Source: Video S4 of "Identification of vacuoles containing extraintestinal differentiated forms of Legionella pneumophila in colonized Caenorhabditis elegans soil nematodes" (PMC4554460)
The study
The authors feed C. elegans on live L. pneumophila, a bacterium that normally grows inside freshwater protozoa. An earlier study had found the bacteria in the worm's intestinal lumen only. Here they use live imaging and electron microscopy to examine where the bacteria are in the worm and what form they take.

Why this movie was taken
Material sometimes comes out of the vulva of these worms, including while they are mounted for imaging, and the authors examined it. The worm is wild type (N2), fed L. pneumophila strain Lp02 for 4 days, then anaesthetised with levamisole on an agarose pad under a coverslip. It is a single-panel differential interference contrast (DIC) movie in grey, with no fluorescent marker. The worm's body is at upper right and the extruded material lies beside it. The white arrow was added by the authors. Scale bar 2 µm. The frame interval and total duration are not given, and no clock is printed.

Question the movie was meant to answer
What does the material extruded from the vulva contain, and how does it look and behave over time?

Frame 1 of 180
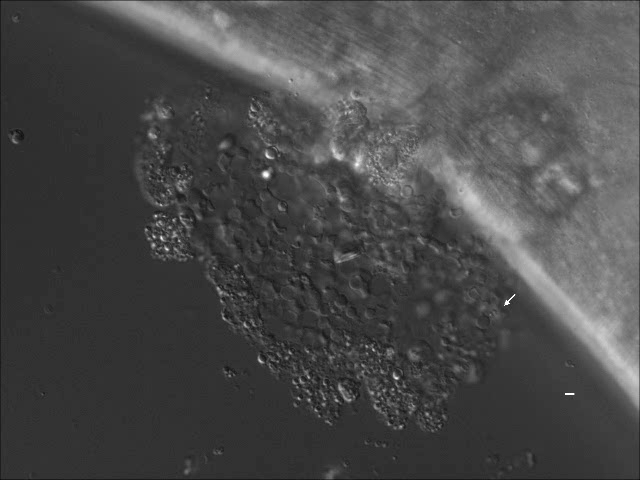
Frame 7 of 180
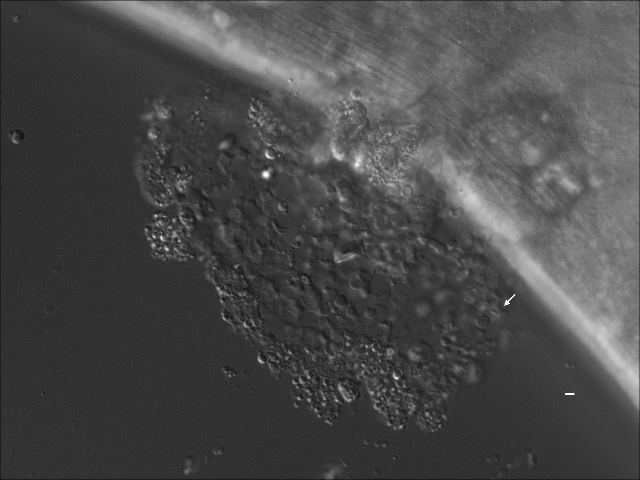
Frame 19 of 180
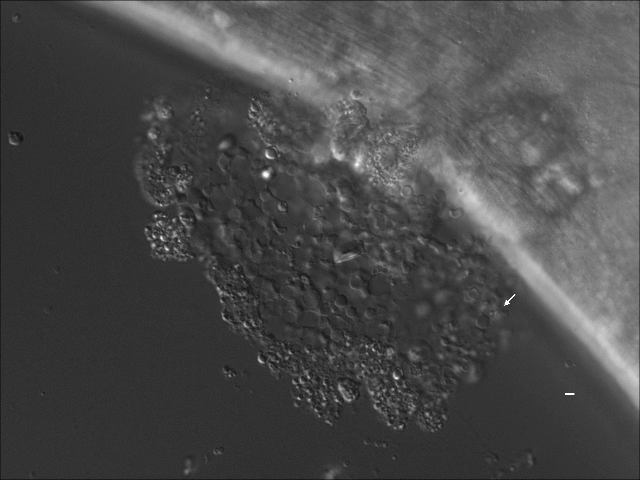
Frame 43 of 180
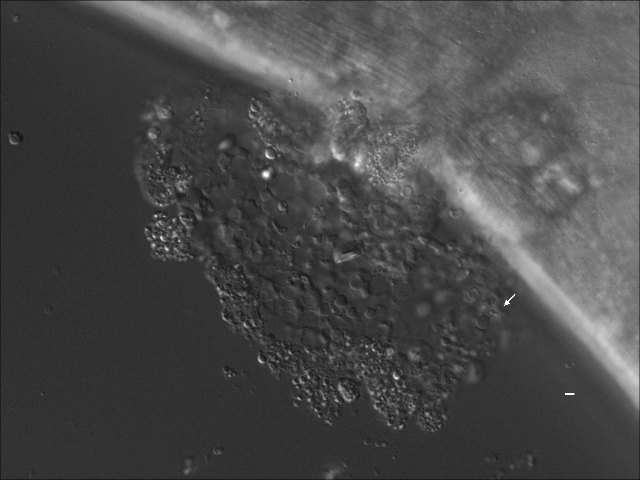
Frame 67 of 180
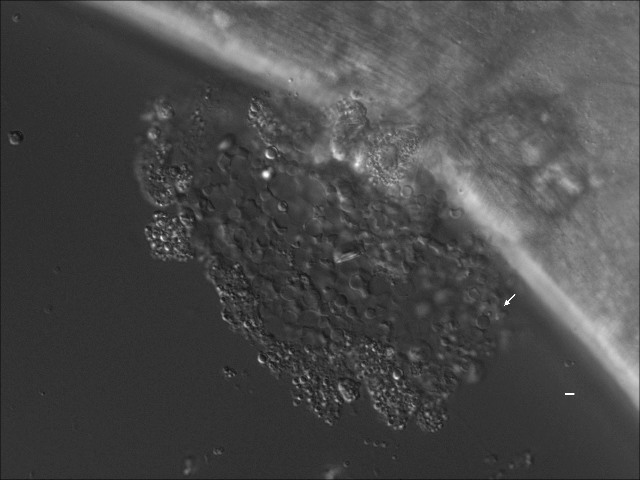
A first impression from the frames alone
A few granules stay mobile in a pocket of roughly 2–3 µm while the packed granules elsewhere are locked. Seen: two, perhaps three, roundish granules repeatedly separate (to about 2 µm near frame 67), draw together (frame 151), loosen (frame 163) and end as one compact bright spot (frames 169–176), without leaving the area. Similar-sized granules in the marginal clumps keep their neighbours. Inference: the mass has a fluid compartment, such as a vacuole with an unresolved membrane, a watery gap or a loose tether. The authors describe the vacuole contents in this movie as coccoid, motile bacteria. The movie supports local mobility and confinement, but not active motility or bacterial identity. A pocket that survives extrusion would matter because it would mean that bacteria can leave the worm in membrane-bound packets.

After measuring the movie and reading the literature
Two jiggling granules in a worm's expelled material
In material squeezed out of one Legionella-fed worm, two bacterium-sized granules jiggle within a spot about 2.5 µm wide while tightly packed granules stay nearly still; the authors already point to this spot, and a similar small dot drifting outside jiggles just as much, so swimming is not shown.

Worms fed Legionella for four days often leak material from the vulva. The authors' arrow in this movie marks a place where a few granules move. The first reader reported that they stay mobile in a small pocket while packed granules are locked, and inferred a fluid compartment.

Several needed tests cannot be run: there is no membrane dye, bacterial label, killed control, uninfected extrusion or frame interval. What encloses the granules, what they are and what drives them is untested.

The observation holds for two granules in one pocket of one worm. The movie has 30 effective exposures on a steady stage. Change at the arrow is about 100 times background and the strongest inside the mass. The granules step 0.47 µm per exposure; the round body beside them steps 0.016 µm. A first comparison with 42 packed granules exaggerated the contrast because its search window was narrow. A wider test of 734 peaks gives a median of 0.054 µm; 11 exceed 0.4 µm, all faint and prone to tracking error. Most packed material is nearly still, but 'locked everywhere' is too strong. The pair visits a zone about 2.5 µm wide and reaches 2.05 µm apart at frame 67. The final merging is by eye only. One granule plateaus over short lags; the other does not.

Is this swimming? A clean small dot outside the mass steps 0.55 µm, as much as the granules. Thermal motion in fluid is therefore sufficient. This comparison is thin: 3 of 11 loose particles step at least 0.4 µm, two of them faint, and eight step less. Swimming is unshown, not excluded. No rim is visible and the zone is a crescent against the round body, so a gap or loose attachment is as likely as a vacuole.

Inside infected worms, the arrowed vacuole in S2 and one edge of a round body in S5 change faster than nearby tissue, but two other S5 sites hardly do and the S2 gut lumen changes more. No other opened movie shows extruded material.

The paper already reports the finding: the legend names a vacuole of motile coccoid bacteria at the arrow, and the Discussion proposes release through the vulva. No figure viewed shows the extrusion. Legionella-filled vesicles leaving amoebae are known. What remains is a small caution: here 'motile' is shown only as 'mobile'.

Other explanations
Mechanism:
(1) Active swimming of bacteria in a vacuole (the authors say 'motile'): about 15%. For: they move more than 8 of 11 loose particles. Against: the best-matched loose dot moves as much; successive steps anticorrelate (about -0.5 and -0.2), though confinement and localisation error also give that. At unknown, coarse sampling short runs would be missed.
(2) Other driven motion, such as local flow or slow rearrangement carrying granule 2: about 12%. For: granule 2 shifts position at exposure 12 and its MSD keeps rising. Against: the adjacent body does not move.
(3) Drift, focus or compression artefact: <3% (static neighbour).
Container, asked separately: vacuole about 50%; gap or loose attachment with no enclosing wall about 50%. The crescent zone, absence of a rim and edge position favour the latter; excursions of about 2 µm and the authors' judgement favour the former.
Identity, asked separately: Legionella about 65%, host granule or debris about 35%; no marker here.

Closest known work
PMC4554460 (opened): same object, arrow and claim, including exit in vacuoles through the vulva. Left over here: step sizes and a weak passive-motion comparison.
PMC10303339 (opened, passages): Acanthamoeba excretes Legionella-filled vesicles; same packaging idea, in a protozoan, by staining.
PMC7601845 and PMC5155589 (abstracts only): bacteria packaged by Tetrahymena; superdiffusive granules in Acanthamoeba.
Nothing biological is left as new.

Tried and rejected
Artefact: rejected. Vacuole rim: sought, not seen. Third granule: not established. First packed-granule test (n=42) had a restrictive window and chosen clumps; replaced by 734 peaks, which weakened the contrast from 30-fold to roughly tenfold. Passive comparison extended from 2 to 11 loose particles, which weakened it; one further spot (48,49) was dropped for contrast of only 3. Diffusion constant: not computed, no frame interval. S3A against S3B: cell-wide motion (15.7 vs 20.6 at the 99.9th percentile) is confounded by cell movement.

